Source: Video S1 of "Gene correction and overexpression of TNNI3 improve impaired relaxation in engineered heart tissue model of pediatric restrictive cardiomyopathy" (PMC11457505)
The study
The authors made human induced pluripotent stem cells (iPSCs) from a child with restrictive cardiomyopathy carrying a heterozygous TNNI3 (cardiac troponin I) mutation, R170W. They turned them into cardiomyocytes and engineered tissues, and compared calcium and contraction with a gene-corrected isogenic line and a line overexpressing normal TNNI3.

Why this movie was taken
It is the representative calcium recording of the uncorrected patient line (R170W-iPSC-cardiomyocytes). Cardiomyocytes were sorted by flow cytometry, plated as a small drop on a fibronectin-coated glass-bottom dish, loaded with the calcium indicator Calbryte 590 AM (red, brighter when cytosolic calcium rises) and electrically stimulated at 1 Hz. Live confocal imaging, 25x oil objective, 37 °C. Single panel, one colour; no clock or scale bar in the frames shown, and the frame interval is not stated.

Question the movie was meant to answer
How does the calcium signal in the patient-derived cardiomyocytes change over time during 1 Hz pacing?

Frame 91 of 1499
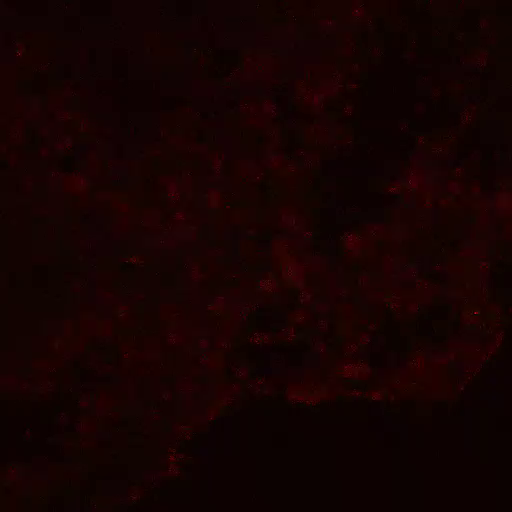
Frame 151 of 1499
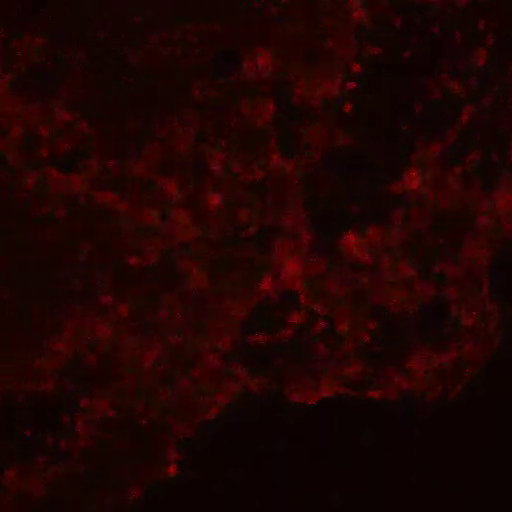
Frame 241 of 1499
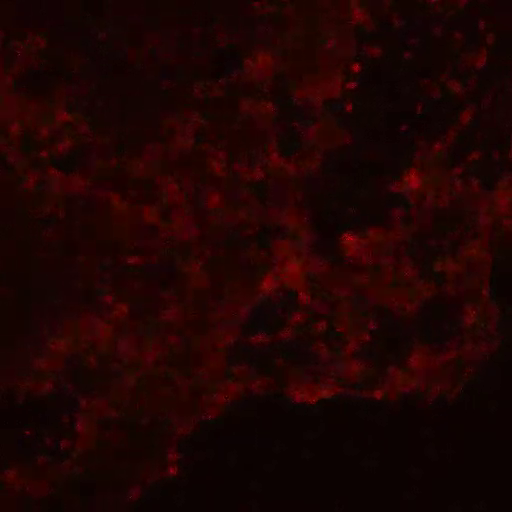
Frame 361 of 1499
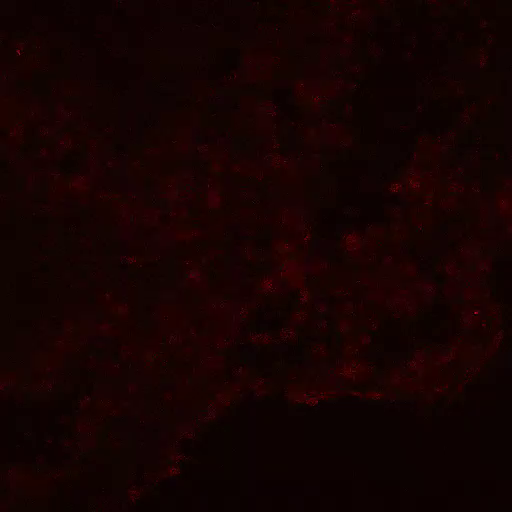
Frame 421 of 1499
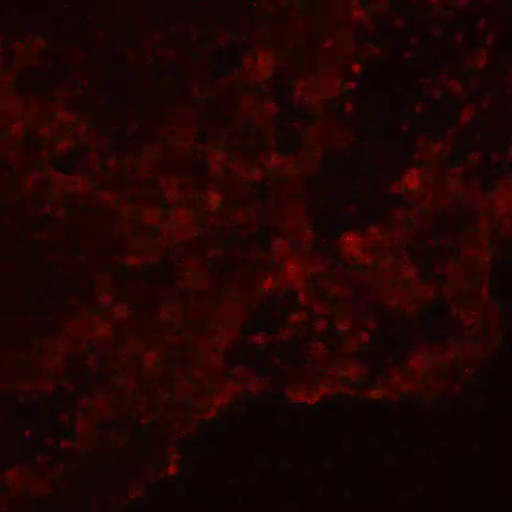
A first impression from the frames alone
The patient transient is long because of a broad plateau, while the fall itself is not obviously slow. From the earlier measurement, calcium stays above 90% of peak for about 0.2 s and halves at about 0.34 s, against about 0.1 s and 0.21 s in the matching corrected recording, yet the 90% to 10% fall takes about 0.2 s in both. The kymograph shows equally wide, flat bands at every beat here. Stronger buffering by calcium-sensitized troponin might be expected to slow the fall, so a plateau-only change points at least as much to a longer action potential or prolonged release. The overexpressing line reportedly had a rounder peak and slower fall, so it does not simply restore the corrected shape. Dye saturation could flatten the peak and imitate a plateau.

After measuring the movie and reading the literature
Patient heart cells hold calcium high for longer
In one recording, heart cells with the patient's troponin mutation keep calcium near its peak about 0.1 s longer than corrected cells and then clear it about as fast; the cause was not measured, and the paper's own example traces show slower clearing too.

What is missing comes first: there is one patient calcium movie and no voltage recording, so neither repetition nor cause can be tested.

A long calcium signal can mean that calcium keeps arriving, or that it leaves slowly. The first reader proposed a long top with a normal fall. In this movie pair that holds. The patient sheet stays above 90% of peak for 215 ms against 75 ms in the corrected sheet, while the 90-to-10% fall takes 218 and 223 ms. Locally, 503 of 512 patient blocks have a half-width beyond the corrected movie's 95th percentile, but only 49 of 512 do for the 75-to-25% fall. Cytoplasmic rings around 139 patient and 105 corrected nucleus-like spots agree: half-width 336 against 206 ms, fall constant 88 against 93 ms.

Some measurements go against it. In the tenth of pixels that brighten earliest, the patient signal peaks early, sags and falls more slowly (tau 101 against 82 ms; 90-to-10% fall 309 against 177 ms). The block 90-to-10% fall is slightly longer (216 against 201 ms). The flat look is partly a blend of early cytoplasm and late nucleus-like signal. Saturation is unlikely: relative brightening is no greater than in the corrected movie.

The paper already reports a later peak and plots a broad, shouldered patient transient. Read by eye, its example traces also fall more slowly than controls, so an unchanged fall belongs to this movie pair and is not shown for the line. The overexpressing movie likewise disagrees with its plotted trace: half-width about 0.31 s against 0.14 s. The useful point is the metric. Published 'tau' is time from 100% to 20%, which mixes the late part of a dome with clearance. It separates these two movies (238 against 184 ms) although their 75-to-25% falls are equal.

For cause, longer supply followed by normal clearance fits best (about 45%). In a toy scan it reproduced the pattern in 87 of 150 parameter sets, against 1 of 150 for halved uptake and 0 of 150 for slower troponin release; the model omits voltage and feedback. A longer action potential is one possible source, and a related mutant showed shortened early repolarization. Batch, field or maturity differences remain a serious rival (30%). The nearest paper, on isogenic troponin T mutant cells, has the same blunt waveform with slower decay. Re-analysing the paper's 90 regions per line, with top and fall measured separately, would decide whether this is general.

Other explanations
1. Field, batch or maturity difference between two single movies: about 30%. For: one movie per line, different cell density, and S8 disagrees with its own plotted trace. Tissue blots show less TNNI1 in patient than corrected tissue (Fig 4c), so maturity may differ. Against: the paper's 90 regions per line over three experiments also show a later peak.
2. Sensitized-troponin buffering or slower reuptake: about 20%. For: R170W raises calcium sensitivity (abstract); the earliest-bright pixels do fall more slowly; troponin T lines have delayed peaks and slowed decay. Against: annulus and block falls match; toy model 0 of 150 and 1 of 150.
3. Dye saturation: under 5%. Relative brightening is 2.6 in patient and 2.9 in corrected blocks, and brighter-responding patient blocks have slightly shorter tops (rho -0.22). Not tested with another dye.
4. Nuclear mixing or spread delay: contributes to flatness, not to width; local 10-90 percentile activation spread is about 23 ms.
5. Motion, focus, compression: under 5% for the width; out-of-plane motion cannot be excluded.

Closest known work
NEAREST, PMC9584061 (opened): isogenic TNNT2 delta160E iPSC cardiomyocytes at 1 Hz, 'obtuse' waveform, later peak, longer half-width and 50% decay time. Same: blunt, wide, late-peaking transient in a thin-filament mutant against isogenic controls. Differs: troponin T, and decay reported prolonged. LEFT AS NEW: only that the mid and late fall are unchanged in one R170W movie.
PMC9061684 (opened): TnT-R173W, delayed peak, slower fitted 90-10% decay, attributed to buffering. The fall itself is slower there.
PMC8718794 (opened): TnT-I79N with voltage and calcium; slower decay without prolonged transients, shortened early repolarization. Opposite pattern.
PMC6036197 (opened): sensitizing mutants including cTnI R145G slow reuptake without altering time to 50% release; cites R193H mice with unchanged calcium decay.
PMC5349585 (opened): nuclear and cytoplasmic transients measured separately, a method precedent.
PMC7077804 (abstract only): R170G/W raise calcium sensitivity of skinned fibres.

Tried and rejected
Clipping and saturation; propagation; in-plane motion; nuclear mixing as sole cause. A first toy model at one parameter set was replaced by a 150-set scan. My earlier statement that every pixel group showed the same pattern was too strong: half-width is longer in all six groups, but the earliest-bright tenth has a shorter 90% top and a slower fall. Searches made found no R170W action-potential study.

